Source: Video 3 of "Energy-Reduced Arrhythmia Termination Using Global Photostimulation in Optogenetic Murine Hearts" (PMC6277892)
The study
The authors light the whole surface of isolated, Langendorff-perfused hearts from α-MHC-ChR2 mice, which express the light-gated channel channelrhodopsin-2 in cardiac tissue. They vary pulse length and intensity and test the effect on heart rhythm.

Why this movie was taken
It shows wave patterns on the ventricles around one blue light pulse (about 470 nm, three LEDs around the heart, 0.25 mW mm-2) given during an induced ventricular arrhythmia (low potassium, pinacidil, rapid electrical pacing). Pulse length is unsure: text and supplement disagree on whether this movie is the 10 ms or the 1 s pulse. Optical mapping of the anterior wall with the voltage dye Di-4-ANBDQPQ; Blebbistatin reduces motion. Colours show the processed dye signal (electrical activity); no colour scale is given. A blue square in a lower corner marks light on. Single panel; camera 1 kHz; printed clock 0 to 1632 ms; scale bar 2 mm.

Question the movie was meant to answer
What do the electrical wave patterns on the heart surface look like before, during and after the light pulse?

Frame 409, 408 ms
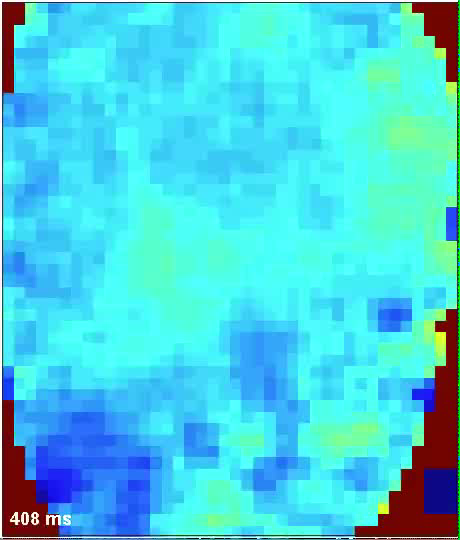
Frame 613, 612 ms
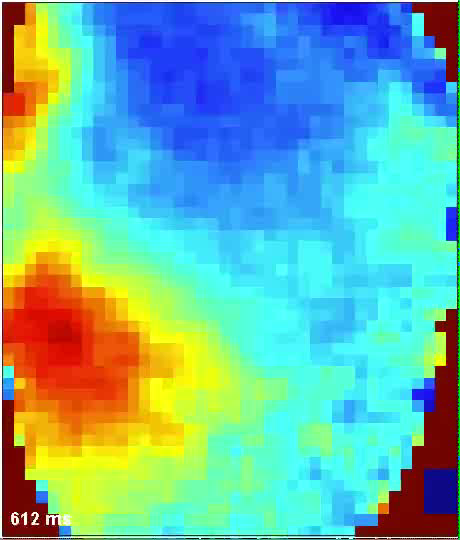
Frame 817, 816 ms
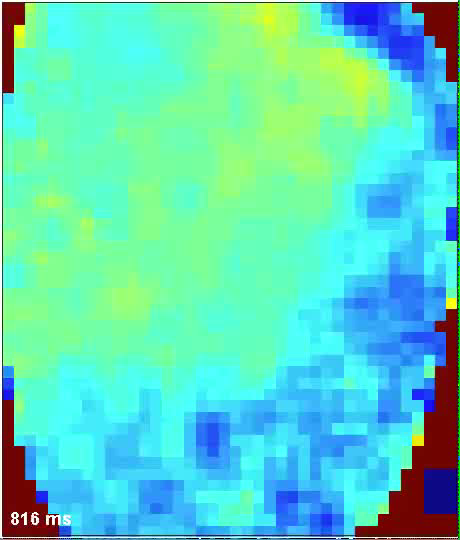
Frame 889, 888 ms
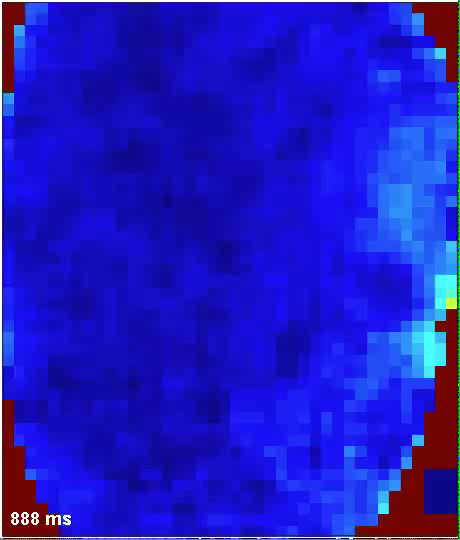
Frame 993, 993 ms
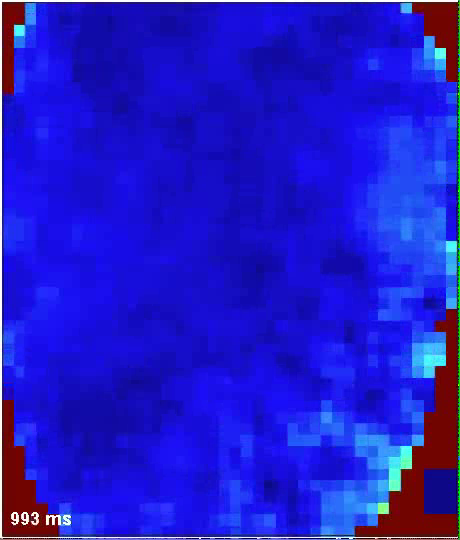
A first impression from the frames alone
The circuit may not be broken by the light: part of its path becomes nearly unreadable. Before light, the apex and lower opposite flank carry a strong part of the rotating wave (45, 93, 138 and 186 ms). Under light this zone becomes low and mottled, and the wave seems to vanish there. Yet a new wave keeps entering at the apical end of the first flank (372, 420, 606 and 792 ms), where the hidden limb should deliver it, with a period only slightly longer than before. Even the broad beat at 1164 ms, which fills the rest of the wall, is weak in this apical zone. So the lost loop could be partly a blind spot in the dye signal, with the wave still passing through. Against a purely optical cause, the basal part of the opposite flank reports the 1164 ms beat fairly well but shows the tachycardia waves only faintly, so some real weakening there is likely. This bears directly on whether light breaks the circuit at once or only slows it until about 843 ms.

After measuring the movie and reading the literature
Light dims, but also silences, one heart flank
In one recording of one mouse heart, blue light dimmed the dye signal on one side, yet in none of nine cycles did the middle of that side show even half the wave that should still have been readable, so the visible circuit was interrupted there while the fast rhythm went on; a smaller zone beside the tip was too noisy to judge.

What would decide this, an electrode on the opposite flank or a panoramic view, cannot be had from the movie. Everything below is one recording of one heart: 3 dark cycles, 9 light cycles.

Before the light, one wave circles the front of the heart: down the opposite flank, across the apex, up the first flank and back over the midwall, about every 52 ms. Under light the opposite flank and right apex go dull. The first reader asked whether the wave still passes there unseen.

Part of that holds. Beats that sweep the whole wall are only 34-57% as tall there as in the dark, against 92-96% on the first flank. Blue light is known to lower this dye's sensitivity, and ChR2 current to shrink and slow the action potential; I cannot split the two. In the lower opposite flank even a full-size wave would be found in only 44% of cycles, so that patch really is nearly unreadable. Its mottling, however, is ordinary noise, present in the dark and in Movie 2.

Elsewhere dimming does not hide the wave. I shrank each zone's dark waveform by its own light gain and added it to light-on noise. In the mid flank it was found every time, even at a quarter of that size; the recording reached half the expected size in 0 of 9 cycles. The base of that flank also gave 0 of 9. At the right apex the signal cleared noise in 6 of 9 cycles and in all 6 it came after the first flank, which it led in the dark. It therefore does not look like the supplier of the next wave, though blur from the first flank could give the same order.

Some results point the other way. Two of 9 mid-flank cycles show 30-39% of the expected wave near the old timing, so a few waves may partly pass. Next to the right apex, one of 8 readable cycles still leads. The gain comes from late, rested beats. Small humps on the flank begin about 120 ms apart, but only 3 of 6 gaps in the base keep that spacing, so two-to-one conduction is only a possibility.

The fast rhythm lasts to about 800 ms on the first flank, so the arrhythmia is not ended at light onset. Its driver is out of view or deep; this is inferred.

The paper already says the pattern is pushed to the boundaries and plots it in Fig. 6, and shows crosstalk in Fig. S1. It does not separate dimming from lost conduction.

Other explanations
1. Optical blind spot with the same surface wave still passing all along the opposite side (first reader): about 10%. For: real dimming; documented same-dye crosstalk; Movie 2 transient outlines the apical-right zone; right low has too little power to refute it (44%); 2 of 9 partial responses in right mid. Against: 0 of 9 cycles at half size in right mid and in right base; 6 of 6 readable apex-right cycles follow rather than lead.

2. Camera saturation: under 5%. Noise ratio stays near 1 where amplitude drops to 0.34-0.51; the one raw trace in Fig. S1 keeps its beats.

3. Per-pixel normalisation or offset subtraction: unlikely alone; as described these are constants that shift or scale, not a light-only shrinkage. The code is not available.

4. Lit epicardium depressed while the circuit continues deeper or out of view: compatible with B, about 50%, untested.

5. A focal source at the unseen apex or border: compatible, about 25%, untested.

6. Two-to-one conduction into the opposite flank: about 25%. For: first gaps about 120 ms (right base 228, 348, 468 ms; mid-right 228, 342, 465 ms); MAP in Fig. 6 by eye every 105-115 ms. Against: right base then peaks at 567, 639, 699, 819 ms (only 3 of 6 gaps near 120 ms); right mid has only 4 peaks; mid-right goes to 57-69 ms gaps in 4 of 7; spectral peaks are 6, 8 and 13.5 Hz rather than one half-rate line.

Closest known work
Nearest: PMC9054908 (opened, passages read). Same dye, 470 nm, ChR2 mouse heart: blue light raises baseline fluorescence and lowers dye sensitivity; ChR2 current lowers action-potential amplitude and upstroke slope, prolongs refractoriness, slows conduction. It covers the dimming. Differs: sub-threshold light and simulated VT circuits.

PMC10729946 (opened, passages): same group and setup; spiral arm pushed to the boundary as the core depolarises, mostly simulated; slower rotation under weak light.

PMC6563676 (opened, passages): review, conduction block by sustained light.

PMC7840178 (opened, passages): simulated spiral drift toward brighter light.

PMC5066272: search hit only, not opened.

Left as new: only the gain-scaled, cycle-counted separation of dimming from wave loss in this one recording, and the changed order at the apex.

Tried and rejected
Matplotlib jet inversion: large residuals, replaced by a palette fitted to the movie. Earliest-site map per cycle: edge pixels and window gave scattered sites, so the entry point of the driver is not measured. Wave ratio over gain along the old core: spurious values above 1 where the dark wave is small. Shuffled-cycle test: apex right and right low keep locked signal (p 0.028, 0.022), right mid and base do not (0.86, 0.65); locking does not give direction. Averaged projection for right low is dropped as evidence: single-cycle power is only 44%. The 2:1 claim of my first draft left out the 639 ms hump and is downgraded. Automatic light-square detection failed in Movie 2; read by eye.

